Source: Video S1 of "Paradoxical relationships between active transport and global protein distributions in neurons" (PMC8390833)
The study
The authors image a voltage-gated potassium channel subunit, Kv4.2, in living neurons to compare how it is transported and how it is distributed in axons and dendrites, and use the data to constrain transport models.

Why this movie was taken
It is the sample time series of the live recordings. Dissociated hippocampal neurons from embryonic rats, 9-13 days in culture, were transfected with mouse Kv4.2 fused to the green fluorescent protein SGFP2. The single channel, shown in orange, reports tagged Kv4.2. Confocal, 63x oil objective, wide pinhole, 37°C. In these recordings the region of interest was repeatedly photobleached with the laser (every 10-20 min in the hour-long protocol), so abrupt drops in brightness can be experimental. One panel; the printed clock runs from 0 to 83.167 min, about 10 s per distinct frame (inferred from the clock). No scale bar. The neurites are not labelled as axon or dendrite. No drug treatment is stated for this movie.

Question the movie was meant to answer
How does the Kv4.2-SGFP2 signal behave along neurites over time, and does any of it change position?

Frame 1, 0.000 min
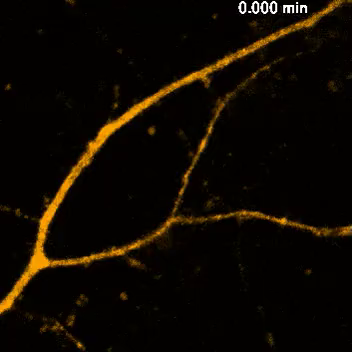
Kv4.2 is the pore-forming subunit of a voltage-gated potassium channel. Four subunits assemble into a channel that carries the fast A-type current, which in hippocampal neurons damps dendritic excitability and back-propagating spikes. Known from other work, the protein is made mainly in the soma, carried in vesicles by motors along microtubules, inserted into the plasma membrane, and later internalised and recycled or degraded. SGFP2 reports all these pools together, so a bright neurite does not by itself mean many surface channels. The experiment asks how this supply moves; bleaching the standing pool should help reveal labelled carriers entering or crossing the darkened stretch.

At the start, tagged Kv4.2 already fills the arbor. A thick neurite divides at a bright triangular branch point into a thick and a thinner daughter, and the thinner one meets a further fork. The signal is almost continuous and weakens in the finer branches, probably in part because they hold less membrane and volume under the wide pinhole. Short side protrusions also carry label and may be filopodia or immature spines. The thick, branching form suggests dendrite, but identity is unconfirmed. Any individual carriers are hidden in this near-saturated background, and one frame cannot show movement.

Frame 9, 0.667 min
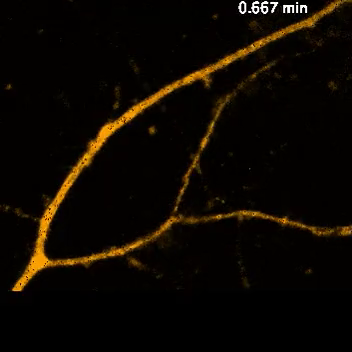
Tagged Kv4.2 remains almost unchanged in the thick neurite and its daughters, so any exchange of channels there over 40 s is masked by the large standing pool. The missing lower part ends in a straight edge across neurite and background alike, so it reflects an incomplete scan, perhaps interrupted for bleaching, not a severed neurite. The sharp dark specks in the brightest segments are probably also from acquisition, not channel-free domains.

The candidate for transport lies outside the thick branches. Faint, elongated Kv4.2 signals appear, shift or vanish along a thin, barely labelled path that seems to cross the arbor: one has shifted toward the thick neurite, and another beside the ascending fine branch has gone while a short streak now projects from that branch. These could be motor-driven carriers in a crossing thin process, possibly an axon, smeared by movement during the scan. A moving filopodium could explain the latter, and the gaps are too long to match the signals securely.

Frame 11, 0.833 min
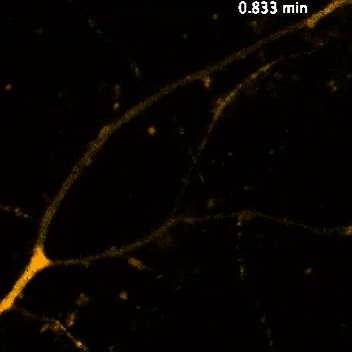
The neuron has not lost its channels: within 10 s the laser has bleached most of the SGFP2 on Kv4.2 along both daughters, leaving only a weak residual signal. Export or degradation would not empty such long stretches so fast, with such sharp limits. The branch point, parent neurite and far end of the thick daughter stay bright, so the supply on both sides of the bleached stretch is intact. Spots and side protrusions beside the dimmed shafts keep their label, so the bleached region probably followed the shafts; their new prominence need not mean channel enrichment.

The boundary at the branch point is still steep, so little labelled Kv4.2 has spread in yet. Slow diffusion in membrane could explain this, though it is too early to separate that from vesicle delivery. Outside the bleached shafts, the faint streak near the thick neurite now ends in a compact spot, and small signals along the crossing path have changed position, consistent with mobile carriers but not traceable individually.

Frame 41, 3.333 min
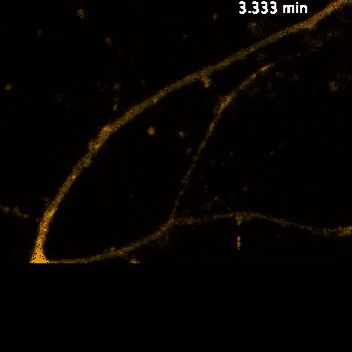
Labelled Kv4.2 is re-entering the bleached thick daughter. Over 2.5 min the sharp boundary at the branch point softens into a gradient, brightest at the base, as expected if the unbleached parent neurite and branch point are the source. New synthesis would be unlikely to produce this pattern so quickly.

The supply has a discrete part with a direction. A bright streak appears near the thick daughter's base at 2.667 min and lies farther out at 2.833 and again at 3.000 min, so a vesicle carrying unbleached channels probably runs outward from the parent pool, visible because bleaching removed the background. It then slows or pauses: a weaker spot stays near its last place at 3.333 min, while another streak has entered near the base. In the thin daughter a spot also shows near the base at 2.333-2.500 min. The smooth gradient could come from membrane diffusion or from many unresolved carriers.

The ascending fine branch also becomes more continuous, away from the branch point; local exchange or partial SGFP2 photorecovery could contribute. Several scans in this interval are cut off without any dimming afterward, so an incomplete scan does not signal a bleach.

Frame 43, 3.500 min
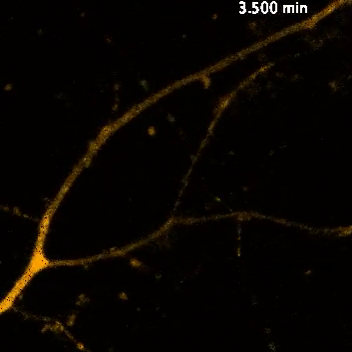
The Kv4.2 supply into the thick daughter persists, but its discrete part has changed within 10 s. The spot that had barely moved for 20 s and the streak nearer the base have both faded from their places, leaving a smoother shaft with one faint patch. Either carrier could have produced it, one moving outward or the other back toward the branch point, so direction cannot be assigned from this single step. Loss of focus could also weaken a spot. If it was a vesicle, its outward run, pause and departure would fit stop-and-go motor transport.

The complete scan shows the parent neurite and branch point still bright, a large reservoir of labelled channels. The recovery gradient survives and the daughters are, if anything, slightly brighter than 10 s earlier, so no second bleach occurred and refilling simply continues. The thin daughter stays weakly labelled. Beyond the shafts, small spots have appeared or vanished, again showing mobility without traceable routes.

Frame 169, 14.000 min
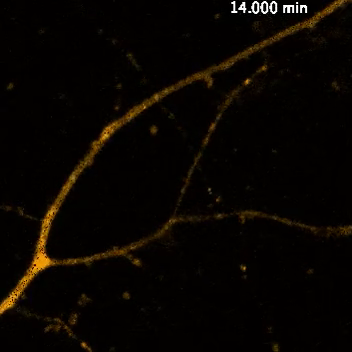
Labelled Kv4.2 keeps refilling the bleached branches, slowly and incompletely, and part of the supply can be seen arriving. In the thick daughter, a small bright spot leaves the base shortly after 4 min and lies progressively farther out until about 6 min, where it stops and is lost; a vesicle carrying channels outward from the parent pool is the simplest reading. More than 13 min after the bleach, the thick daughter is modestly brighter farther out and still grades down from the branch point, while the thin daughter lags. The parent neurite looks slightly dimmer, as expected if it is feeding the daughters, though repeated imaging could also bleach it. Slow membrane spread and many small deliveries could both add to the gradual gain. The ascending fine branch becomes more continuous, and compact spots appear near its far end, possibly carriers.

The crossing path is livelier. Changing beads and streaks repeatedly light up one line, passing the thick daughter, the ascending branch and then the thin daughter's extension. The streak hanging below that extension therefore probably belongs to this separate process, perhaps an axon carrying Kv4.2 vesicles. Several carriers overlap there, so direction remains unresolved.

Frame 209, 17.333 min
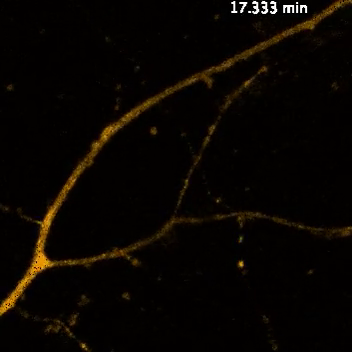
Two modes of Kv4.2 behaviour now separate clearly. In the previously bleached daughters, the labelled pool changes little over these three minutes: the thick daughter still grades down from the branch point and the thin one stays weak. Refilling is therefore slow, as expected for limited diffusion or sparse delivery, and no carrier stands out in the thick shaft.

The crossing process is far more dynamic. A beaded line now runs past the ascending branch, across the thin daughter's extension and beyond it, supporting the idea of one separate process, though not proving it is an axon. A streak appears beside the ascending branch at 16.667 min and is gone at 17.333 min, when a new spot lies beyond the extension. Onward transport could link them, but 40 s is too long to be sure. The brighter bead farther along keeps nearly the same position throughout while its intensity varies, so it may be a varicosity where Kv4.2 vesicles pause or accumulate. The two compact spots near the ascending branch's far end dim but keep their places, so that Kv4.2 is held locally rather than carried off.

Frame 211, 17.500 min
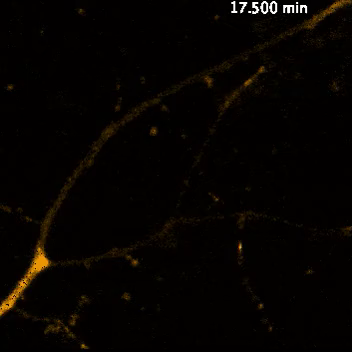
The laser has bleached the daughters a second time, resetting the refilling experiment. Within 10 s, most of the labelled Kv4.2 that had re-entered over more than 16 min goes dark in both shafts and the lower ascending branch, with no change in their form. The parent neurite and branch point stay bright and the boundary between them is steep again, too fast and too confined for export or degradation. The unbleached parent pool is again poised to feed the daughters. Side protrusion tips and the ascending branch's far end keep their label, so these lay outside the bleached path.

The crossing process also escapes, and its cargo keeps moving. The bead I took for a possible varicosity has left its place. A bright streak now lies nearer the thin daughter's extension and a new spot farther away, so that bead was more likely a paused carrier. It could have become either signal, so its direction stays unknown.

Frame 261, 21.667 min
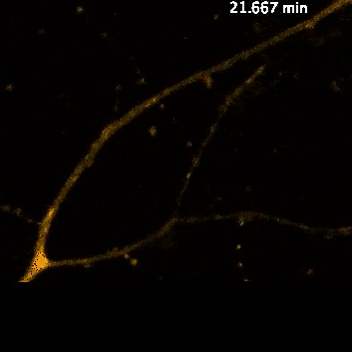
Labelled Kv4.2 is refilling the bleached branches again, repeating the response to the first bleach. Over four minutes the thick daughter brightens and again grades down from the branch point, while the thin daughter gains less. The gain also reaches well beyond the base and into the ascending branch, so slow spread from the branch point alone is probably not enough. Mobile carriers, exchange with the ascending branch's unbleached far end, or partial SGFP2 photorecovery could contribute.

Discrete carriers return with the recovery, and one shows its direction. In the thin daughter a bright spot lies near the branch point at 18.5 min and farther out in each view until about 19.7 min, when it has passed the side protrusion. This is probably a vesicle carrying unbleached channels outward from the parent pool along the darkened shaft. In the thick daughter, spots show at changing places and a bright streak lies near the base by 21.333-21.667 min, less securely linked.

On the crossing process, changing beads also appear on the far side of the thick daughter, in line with those running past the thin daughter's extension. This strengthens the case for one long separate process, possibly an axon.

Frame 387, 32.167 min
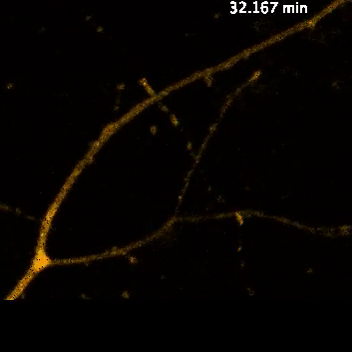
Labelled Kv4.2 slowly refills the daughters for a second time. Nearly 15 min after the second bleach, the thick daughter is brighter along its length but still grades down from the branch point, and the thin daughter still lags. This fits a persistent parental supply that spreads slowly; diffusion and many small deliveries remain inseparable in the bulk signal.

The crossing process now shows carriers travelling in one direction. A bright signal on the far side of the thick daughter approaches it between 27.333 and 27.833 min and stops just short of crossing it, where it stays for about three minutes. From about 31.2 min a long streak appears past the thick daughter, and signals then lie successively at the ascending branch and, by 32.0 min, at the thin daughter's extension. Motor-driven vesicles moving outward, away from the thick daughter, explain this. A beaded line spans the thick daughter and reaches the ascending branch, the best evidence yet for one continuous process. Its signals repeatedly occupy a few sites: just beyond the thick daughter, at the extension, and farther out. Carriers probably pause there, perhaps at varicosities.

The ascending branch's two far-end spots draw together and merge at about 25-26 min into one bright tip while its edge pulls back slightly, as in a small retraction that gathers Kv4.2.

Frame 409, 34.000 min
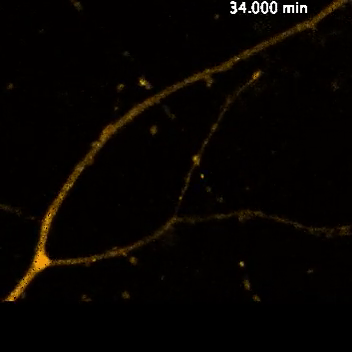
The crossing process is now unloading one stretch and carrying Kv4.2 onward. Within about 50 s, the bright streak at the thin daughter's extension leaves and successive signals lie farther out, until one halts well beyond the extension. A smaller spot also appears in successive places between the ascending branch and that extension, each nearer the extension. Motor-driven vesicles moving away from the thick daughter explain both, in line with the preceding minute. Traffic the other way is not excluded, because a streak also appears transiently beyond the thick daughter.

The beads between the thick daughter and ascending branch do not simply fade: they part at about 32.7 min. One reaches the point where the crossing process meets the ascending branch by 33.0 min and holds there for about a minute; the other falls back to the edge of the thick daughter and also waits. The held spot therefore most likely belongs to the crossing process, a paused carrier, although overlap leaves some doubt. The spot just beyond the thick daughter also persists, fitting a stopping site.

The recovering daughters barely change, showing how much slower their net refilling is than carrier movement.

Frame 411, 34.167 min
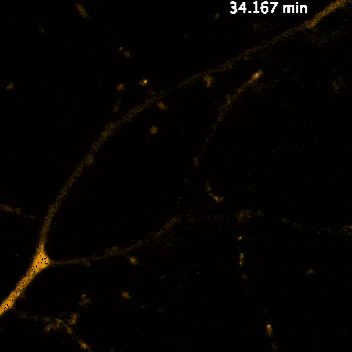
The laser has bleached the daughters a third time, about 16.7 min after the second, ending another partial refill. Within 10 s, Kv4.2-SGFP2 goes dark along both daughters, the thin daughter's extension and the lower ascending branch, while the parent neurite and branch point stay bright behind a steep boundary. The shafts keep their form, so the channels are probably still there but unlabelled, and the refilling test restarts from the same parental pool.

The carrier waiting where the ascending branch and crossing process overlap fades to a faint patch. Since it lay in the bleached path, this cannot show whether it left or was bleached in place.

Beyond that path, the crossing process keeps its labelled Kv4.2. A short streak now lies between the ascending branch and the extension, with changed spots farther out, and another spot appears beside the thick daughter. Outward travel remains plausible, but these carriers cannot be matched securely across the bleach.

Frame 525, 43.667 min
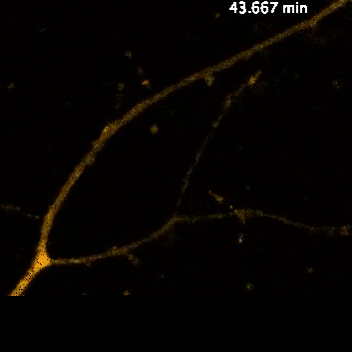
Labelled Kv4.2 is refilling the bleached branches a third time, again from a parent neurite and branch point that stay bright. The thick daughter makes about a third of its eventual gain within 1.5 min, far beyond its base as well as near it, then gains more slowly. Slow spread from the branch point alone would not explain that early distant gain; fast carriers, exchange with unbleached ends or partial SGFP2 photorecovery could. The extension and the ascending branch lag and stay dimmest. Carriers are visible in the thick shaft: a bright spot moves outward from near the base between about 35.7 and 37.0 min, probably a vesicle with unbleached channels.

The side protrusion on the thin daughter, bright just after the bleach, loses about a third of its signal as the shaft refills, while the thick daughter's protrusion hardly changes. Exchange with bleached channels in the thin shaft could explain this, though imaging loss or focus could contribute.

On the crossing process, one bright carrier leaves its stop just beyond the thick daughter at about 38.3 min, passes the ascending branch, pauses for some 10-20 s before the extension, and is far beyond it by 40.0 min. Outward transport with a short stop at a repeated site is clearly resolved here.

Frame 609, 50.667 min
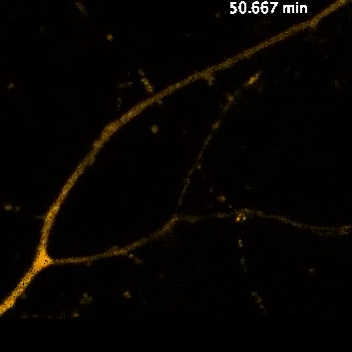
Labelled Kv4.2 is nearing the end of a third slow refill, now 16.5 min after the bleach. The thick daughter gains modestly and is brightest near its base, still graded from a bright branch point, while the thin daughter fills more evenly but stays dimmer. The same incomplete, parent-weighted recovery after each bleach suggests that the supply persists but its net spread is slow; diffusion and unresolved deliveries remain inseparable.

The crossing process now carries Kv4.2 inward, toward the thick daughter. A bright signal far beyond the extension at 46.333 min comes nearer in successive views and reaches the extension at 47.333 min. A streak then lingers for about a minute between the extension and the bead just short of it. From 48.5 min it runs on past the ascending branch and reaches the near side of the thick daughter at 49.667 min, appearing on the far side by 50.667 min. One vesicle that pauses at a stopping site is the simplest reading, although a hand-over to another carrier during the pause is possible. Since earlier carriers went the other way, traffic runs in both directions. One spot stays at the extension, supporting the stopping site, and faint beads trace the process farther past it.

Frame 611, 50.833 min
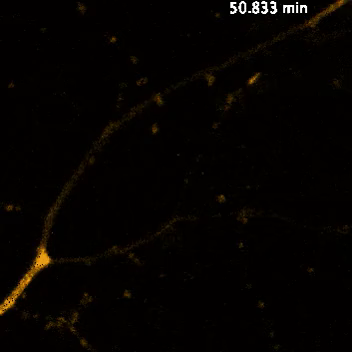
The laser has bleached the daughters a fourth time, again about 16.7 min after the last, ending the third partial refill. Within 10 s, Kv4.2-SGFP2 dims along both daughters, the thin daughter's extension and the lower ascending branch, while the parent neurite, branch point and thick daughter's far end stay bright. Such an abrupt, confined loss means the channels have probably lost fluorescence, not left. Side protrusions and the ascending branch's far end keep their label, so they hold unbleached Kv4.2 that could re-enter the shafts alongside the parental supply.

The bright spots at the extension fade too, but they lay in the bleached path, so this does not show departure. Just outside it, the spot between the ascending branch and extension holds its place, probably a paused carrier. Beyond the thick daughter, the streak has given way to a compact spot and another farther out. Movement away from the daughter is possible, supporting two-way traffic, but the signals cannot be matched.

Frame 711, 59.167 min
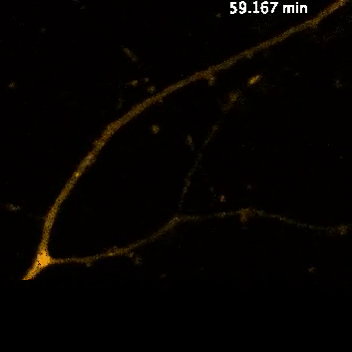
Labelled Kv4.2 is refilling the bleached branches a fourth time, and the thick daughter now shows a direction for part of its supply. Its shaft makes about a third of its gain within 1.5 min, along its length, then gains more slowly, with the base and branch point brightest. The thin daughter's extension and the ascending branch lag and stay dimmer.

Small spots leave the thick daughter's base early in the refill, and at 56.8 min a bright streak emerges from the branch point and advances in each view until about 58 min, when it stops well out along the shaft for nearly a minute. This is an outward run of a probable vesicle, followed by a pause. At about 59 min it begins to move back. The thin daughter also sends spots outward, one passing its side protrusion between 56.5 and 57.0 min. A brighter spot at that protrusion stays in place for several minutes before fading, so that Kv4.2 is probably held locally.

The crossing process fills with several beads by 55.000 min, which then leave in opposite directions: one moves past the ascending branch and the thick daughter to the far side by 58.8 min, while another leaves the extension and travels outward until about 59 min. Bidirectional transport empties the stretch.

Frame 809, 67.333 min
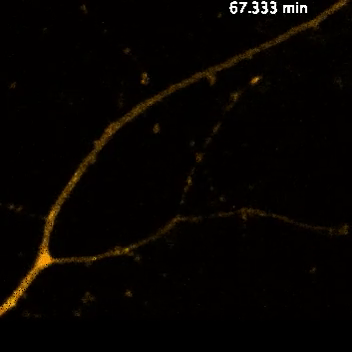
Labelled Kv4.2 has nearly completed its fourth partial refill, 16.5 min after the bleach, and net recovery has become very slow. The thick daughter barely gains and still grades down from the branch point, while the thin daughter, its extension and the ascending branch become somewhat more continuous but stay dimmer.

Against this steady pool, carriers also travel back toward the branch point. In the thick daughter, the bright streak that had paused well out along the shaft returns almost to the branch point by about 60.4 min, so a vesicle reversed rather than delivering its cargo. A smaller spot keeps to one short stretch until about 63 min, which fits pausing or local accumulation. In the thin daughter, a spot moves toward the branch point between 65.2 and 66.2 min and then stays; a second spot lies farther out at 67.333 min.

On the crossing process, one small spot moves inward from beyond the extension and reaches it at about 64.0 min. A spot just beyond the thick daughter stays near one place from 62.000 min and becomes brighter, and at about 66.5 min a bead from the far side joins it, so this repeated stopping site gathers arriving Kv4.2.

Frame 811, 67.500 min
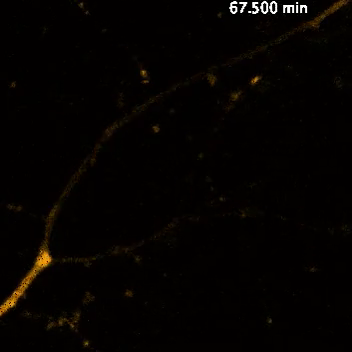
The laser has bleached the daughters a fifth time, again 16.7 min after the last, so the slow fourth refill ends by experiment, not by channel loss. Within 10 s, Kv4.2-SGFP2 dims along both daughters, the thin daughter's extension and the lower ascending branch, while the parent neurite and branch point stay bright. The two spots in the thin daughter vanish with the shaft, probably bleached rather than transported away. A faint residual signal near the thick daughter's base could be incomplete bleaching or early entry from the parent pool.

Outside the bleached path, the ascending branch's bright tip and the spot between it and the thick daughter hold their places, so these Kv4.2 pools are locally retained for now. Just beyond the thick daughter, the crossing process keeps its signal at the repeated stopping site, though it now looks like two small spots; a bead farther out has gone. Carriers there may be rearranging or departing, without a clear direction. Spots near the lower edge may only be newly scanned.

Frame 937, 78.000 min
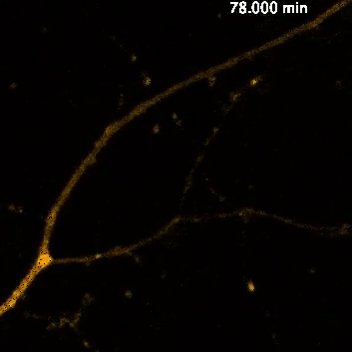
Labelled Kv4.2 is refilling the bleached branches a fifth time. As after the fourth bleach, the thick daughter regains signal along its length within 2 min, then gains slowly while still grading down from the branch point. The thin daughter, its extension and the ascending branch lag. The parental supply therefore still works after repeated bleaching, but the early distant gain again needs more than slow spread from the base, such as fast carriers or partial SGFP2 photorecovery. A compact spot leaves the base of the thin daughter at about 76.8 min and is well out along the shaft by 78.000 min, probably a vesicle carrying unbleached channels outward.

On the crossing process, a bright streak appears just past the ascending branch at 70.667 min, reaches the extension by 72 min, waits there for more than a minute, and leaves outward at 73.833 min, with a bright signal far out by 74.167 min. This is stop-and-go outward transport. Traffic then comes the other way: a very bright spot enters from the far edge of the field at 77.000 min and has moved inward by 78.000 min. The ascending branch's bright tip stays put throughout, so its Kv4.2 is held locally, unlike this traffic.

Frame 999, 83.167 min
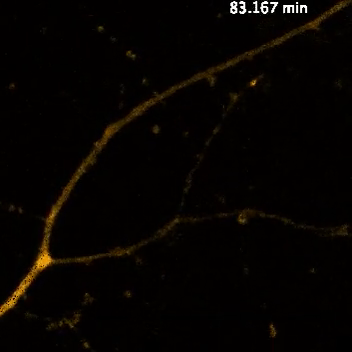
Kv4.2 carriers now travel the crossing process toward and past the thick daughter, in the longest run of the movie. The bright spot far beyond the thin daughter's extension creeps inward and pauses until 80.000 min. It then advances in every 10 s view at a nearly steady rate: past the extension by 80.5 min, the ascending branch by about 81.0 min, the thick daughter at about 82.0 min, and well beyond it by 82.833 min. With brightness and pace kept from view to view, one motor-driven vesicle switching from slow to fast movement is the simplest reading. Outward runs were seen earlier on the same process, so its traffic is two-way; soma-relative direction is unknown.

A second spot approaches the extension at 81.0-82.0 min, and one then holds there through 83.167 min, supporting a repeated stopping site. In the thin daughter, the spot seen at 78.000 min moves farther from the branch point, waits for about a minute from 78.2 min, and moves on outward by about 79.7 min, suggesting outward delivery with a stop. Meanwhile both daughters gain little and remain dimmer than the parent neurite: individual carriers move quickly, but the bulk pool refills slowly.

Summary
Kv4.2 subunits form A-type potassium channels, which neurons must carry far from the soma. Here tagged Kv4.2 initially fills a parent neurite and its daughters (0.000 min). Five bleaches, first seen at 0.833, 17.500, 34.167, 50.833 and 67.500 min, darken the daughters while the parent and branch point stay bright. These losses are experimental. After each, the thick daughter regains signal along its length, about a third of its gain within 1.5 min, then gains slowly, grading down from the branch point, while the thin daughter stays dimmer. No refill restores the starting level, and later refills generally end lower. Membrane diffusion and many small vesicle deliveries could both contribute. Spots, probably vesicles with unbleached channels, mostly run outward from the branch point in the recovering shafts (2.667-3.000, 18.5-19.7, 56.8-58, 76.8-78 min), but some turn back (59-60.4, 65.2-66.2 min). A thin process crossing the arbor, possibly an axon, carries beads in both directions: outward past the extension at 31.2-33.0, 38.3-40.0 and 70.7-74.2 min, inward toward and past the thick daughter at 46.3-50.7, 57-59 and 77-82.8 min. Kv4.2 thus shows a slowly replaced standing pool and a small, fast-moving one.

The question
The movie answers it in large part. Kv4.2-SGFP2 does change position: discrete signals run along the crossing process in both directions, with pauses, and carriers enter and sometimes leave the bleached daughters. At 10 s per frame the brightest of these can be followed view by view; fainter, crowded ones cannot. Labelled channels also re-enter bleached shafts in bulk, as the repeated gradients show (3.333, 14.000, 32.167, 83.167 min), while the parent remains a bright reservoir. Outward means away from the branch point in the daughters; soma position is not shown, so anterograde and retrograde cannot be assigned on the crossing process, nor is its net direction settled. Nor can the movie separate diffusion from delivery in the bulk pool, surface from internal channels, or axon from dendrite. Without a scale bar, speeds cannot be given in real units.

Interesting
1. Carriers repeatedly stop where the crossing process meets the thin daughter's extension (32.0, 47.3, 72-73.7, 83.167 min) and just beyond the thick daughter (28-31, 66.5 min), where a short side process also joins. These could be varicosities, branch points or synaptic contacts. I am confident of the repeated stops, since moving carriers are seen to arrive and leave, but not of their cause. Synaptic and axonal markers with live imaging would test this.

2. The thick daughter brightens far from its base within 1.5-2 min of later bleaches, then slows. Fast vesicles, unbleached channels from the far end or protrusions, or partial SGFP2 photorecovery could explain it. GFP photoswitching in other work takes seconds (PMC4169462), so it might explain the first jump better than the later gain. The pattern is secure, the cause uncertain. Bleaching fixed cells would measure photorecovery; depolymerising microtubules would test transport.

3. The ascending branch's far end carries two spots that merge at about 25-26 min into one bright tip while its edge pulls back slightly; the tip then stays near its place. A small retraction that retained Kv4.2 is likely, because the spots move together, but a focus change is not excluded. My confidence is moderate; a membrane dye with z-stacks and bleaching of the tip would test this.

